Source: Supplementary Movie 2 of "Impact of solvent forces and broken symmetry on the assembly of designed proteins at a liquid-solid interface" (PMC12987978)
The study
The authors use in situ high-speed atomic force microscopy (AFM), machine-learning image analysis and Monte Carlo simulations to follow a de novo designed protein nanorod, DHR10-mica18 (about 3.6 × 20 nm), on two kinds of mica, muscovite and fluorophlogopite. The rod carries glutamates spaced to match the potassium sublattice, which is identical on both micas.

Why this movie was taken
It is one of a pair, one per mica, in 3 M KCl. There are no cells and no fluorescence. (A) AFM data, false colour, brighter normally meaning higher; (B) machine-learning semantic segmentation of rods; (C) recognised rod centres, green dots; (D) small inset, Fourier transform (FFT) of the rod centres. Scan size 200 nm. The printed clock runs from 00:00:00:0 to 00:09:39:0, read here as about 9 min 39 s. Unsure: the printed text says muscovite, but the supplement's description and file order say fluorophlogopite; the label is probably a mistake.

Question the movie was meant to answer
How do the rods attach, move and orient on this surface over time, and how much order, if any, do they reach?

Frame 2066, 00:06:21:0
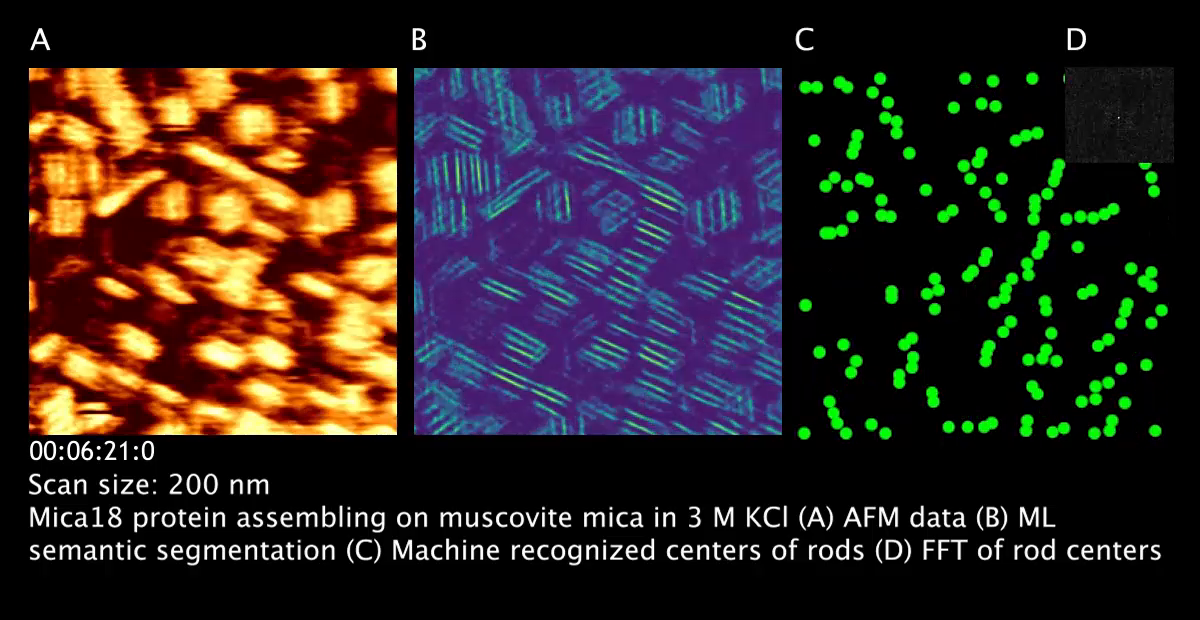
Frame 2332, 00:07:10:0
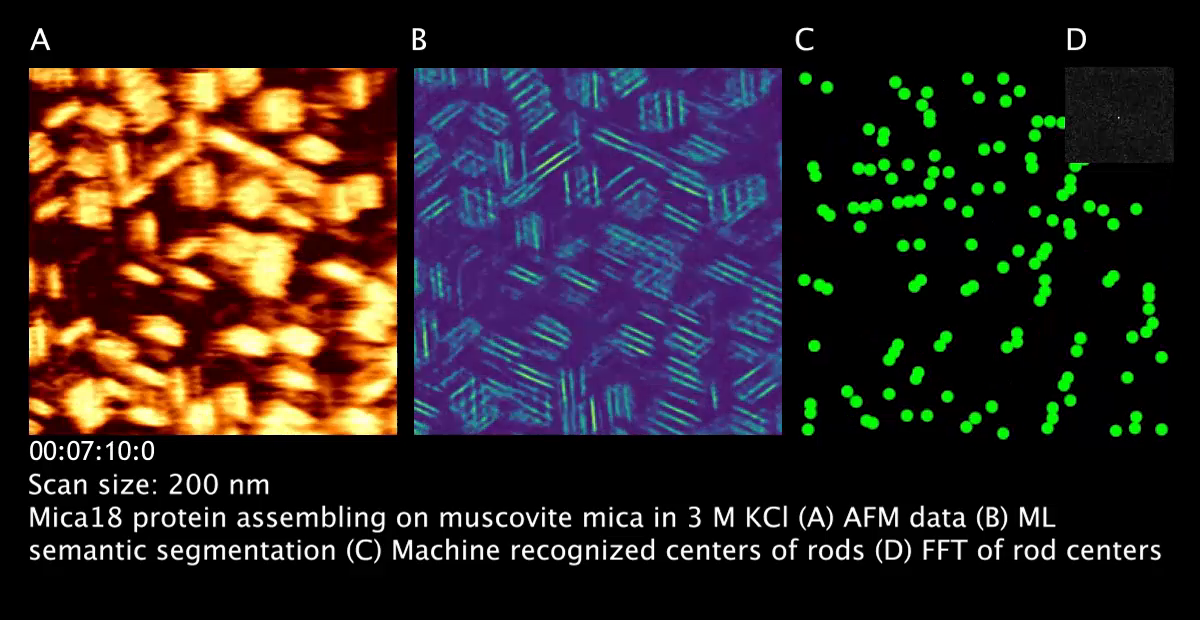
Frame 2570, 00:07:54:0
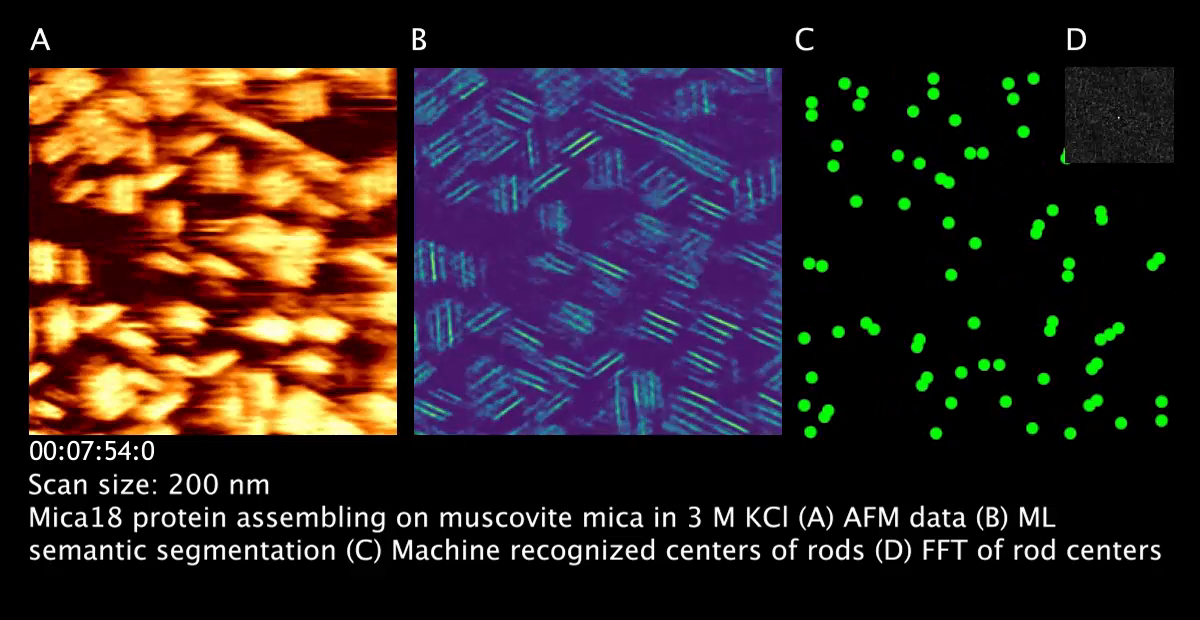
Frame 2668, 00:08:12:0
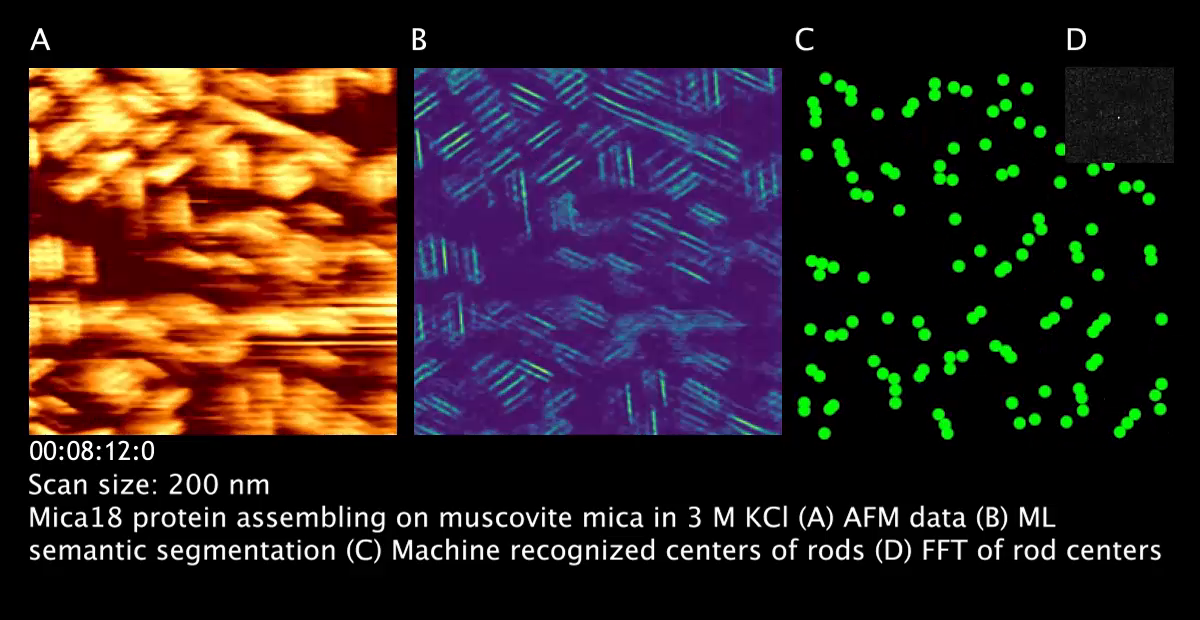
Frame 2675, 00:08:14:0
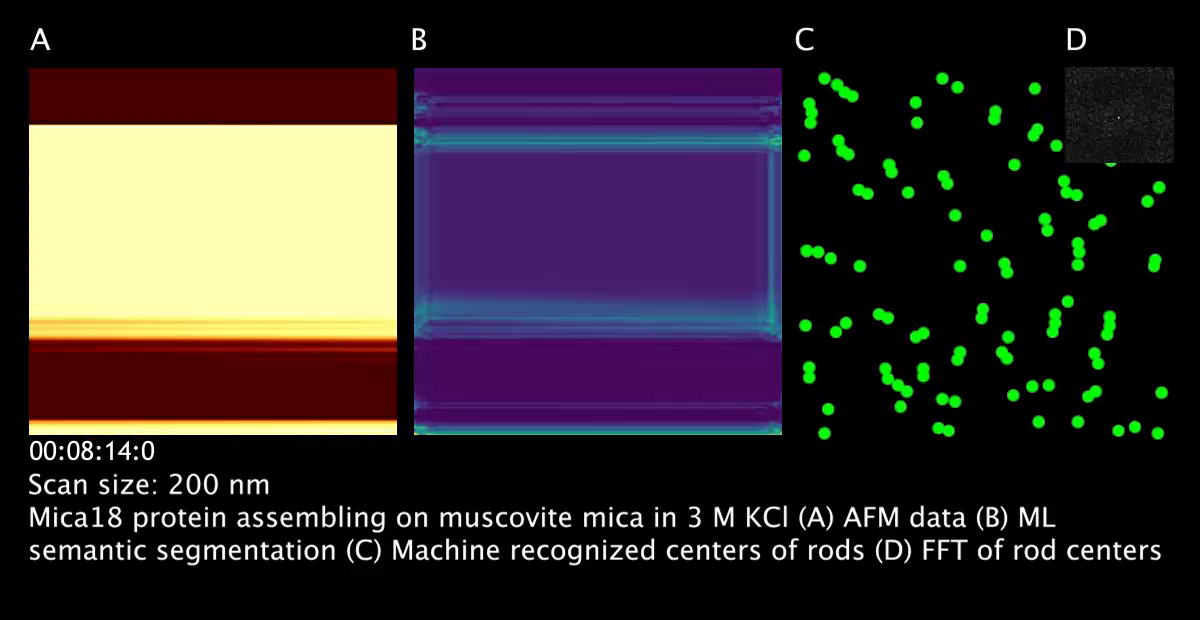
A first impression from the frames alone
A bare gap several rods wide stays open for over three minutes, although the early sparse band filled within about one. Seen: the sparse middle band at 0:00-0:33 becomes populated with bundles by about 1:06. In contrast, the gap at left, open from about 6:13, holds one lasting small bundle at one side and otherwise only brief or dim occupants through 9:39, even though it is wide enough for several rods in any direction. Established: rods should adsorb wherever the same potassium sublattice is exposed. Inference: the free-rod supply may have fallen, a new stack may need several rods to arrive together (a nucleation barrier), or this patch of mica may differ in charge or ions. Each says something different about what limits coverage.

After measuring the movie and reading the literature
A long-lasting bare gap among surface-bound protein rods
One patch of mica, wide enough for several protein rods, really does stay almost empty for the last third of the movie; about half of the other gaps also stayed sparse for as long as they could be followed, and the movie cannot say why this one did.

The tests that would settle the cause cannot be run on this movie: fresh protein added late, lattice imaging of the bare patch, and a never-scanned field. What follows is one gap in one movie.

Designed protein rods on fluorophlogopite mica form small bundles in three directions and then largely stall. The first reader saw a dark gap that seemed to resist filling for over three minutes, while an early sparse band filled within one.

The gap is real. The sample drifts about 90 nm up and 110 nm right, so I rebuilt the scene in mica coordinates. The gap stays on one patch, with full-height occupancy of 0.01-0.04 in all but one window, a disturbed one, from frame 1981 to the end. It is the largest void in 12 of 12 late blocks and widens from about 18 to 25 nm radius. Occupants are few and brief, or dim.

The contrast with the early band is weaker. That band is other mica, rose only to about 0.3 occupancy, and was streaky enough that fast rods may have looked like emptiness. The late gap was partly present since about frame 181, partly drifted into view, and partly opened when rods left near frame 1950. The printed clock may run about 1.8 times short.

Is this gap special? Following voids chosen in advance, each counted once, gives a mixed answer. From frames 361-1441, 7 of 14 other voids were still sparse after 90 sampled frames, and the gap's arm was average. From 1621 on, 5 of 6 others were sparse at that lag but only 3 of 8 at lag 60, and the gap was lower than nearly all of them. At frame 1081 it was lowest of five; at 1981 it was ordinary. Persistence is therefore common, not universal, and this gap sits toward the persistent end.

The account I prefer, at about 45%, is slow exchange in a nearly arrested layer. It is inferred from flat coverage, the paper's levelling rod count and its low-mobility explanation. A poor patch of mica or a need for several rods to arrive together each keep about 20%. Lack of rods alone is less likely, as other dark areas still filled late. Tip sweeping is unlikely, though one of two late comparisons leans its way.

The paper shows the gap in Fig. 4a without comment and measures no gap lifetimes. Muscovite ends tiled, but that is a different, mobile system.

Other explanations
1. Nucleation barrier, several rods must arrive together (about 20%, may coexist). FOR: 14 full-height entries in the gap, median 2 sampled frames. AGAINST: outside the gap, pixels 6 nm or more from a rod fill nearly as often as those at 3-6 nm, so filling away from rods occurs. Also the paper's hard-rod snapshot at low chemical potential (Fig. 5j) shows irregular empty areas with no attraction in the model (one snapshot, says nothing of lifetime). Single arrivals were not resolved.

2. This mica patch binds rods poorly (about 20%, raised because the gap ranks lowest in several advance-chosen comparisons). FOR: fixed to the mica; right arm sparse from about frame 181. AGAINST: part of it carried rods before about frame 1950 and a bundle stands at its edge; ordinary rank from frames 361 and 1981. Untested.

3. Free rods ran out (about 10% as sole cause). FOR: 1 of 1 large early void filled to 0.31 by lag 60, while larger later ones mostly did not; outside filling fell to 0.007 per block at frames 2113-2593. AGAINST: it was 0.019 at 2593-3073, against 0.021 at 769-1153. These rates include surface rearrangement and blur.

4. Tip sweeping (about 5%). Coverage against scan dwell is not monotonic: at frame 2401, 0.421 least-scanned and 0.429 most-scanned; at 2881, 0.457 and 0.379, the latter in the direction sweeping would give. No unscanned area exists in the movie.

5. Drift or display artefact: rejected for the gap itself, which moves with the mica.

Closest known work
PMC12987978 (opened; source paper) is the nearest: same data, plateau, arrested disordered phase, and a hard-rod model with deposition, evaporation and limited mobility. Left as new: drift-corrected following of one void and counts of how long 26 advance-chosen voids stay sparse (12 with a lag-90 value below 0.15 among 20 others).

PMC12058615 (opened, passages; DNA origami triangles on mica, HS-AFM): non-attractive blocks, slow filling at low concentration, later annealing of defects; differs in particle, salt and mobility, and I saw no tracking of a persistent void.

PMC7496922 (abstract only): HS-AFM tips can disturb binding. PMC13298892, PMC8124256 (abstracts only): adsorption kinetics and limiting coverage by random sequential adsorption. The original DHR10-mica paper (Nature 2019) was not found by search; only a reprinted excerpt was seen.

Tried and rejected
Fixed-window reading: rejected because of drift. Fill rate inside the post hoc mask against outside: circular, since the mask was chosen for being dark; replaced by advance-chosen voids. My first summary, that late voids in general stay sparse and the gap is not special, was too wide and is withdrawn: the once-per-void count is mixed. Positive control for the count: the large early void, picked in the same way, is detected as filling from 0.11 at lag 30 to 0.31 at lag 60. Tip-sweep dwell test: not monotonic. Random re-placement null: gap beyond it, but so was the early band. Movie 1: thresholding fails when debris is bright, so only qualitative. Whole-core 'events' near frames 2305 and 2623 discounted as scan disturbance.

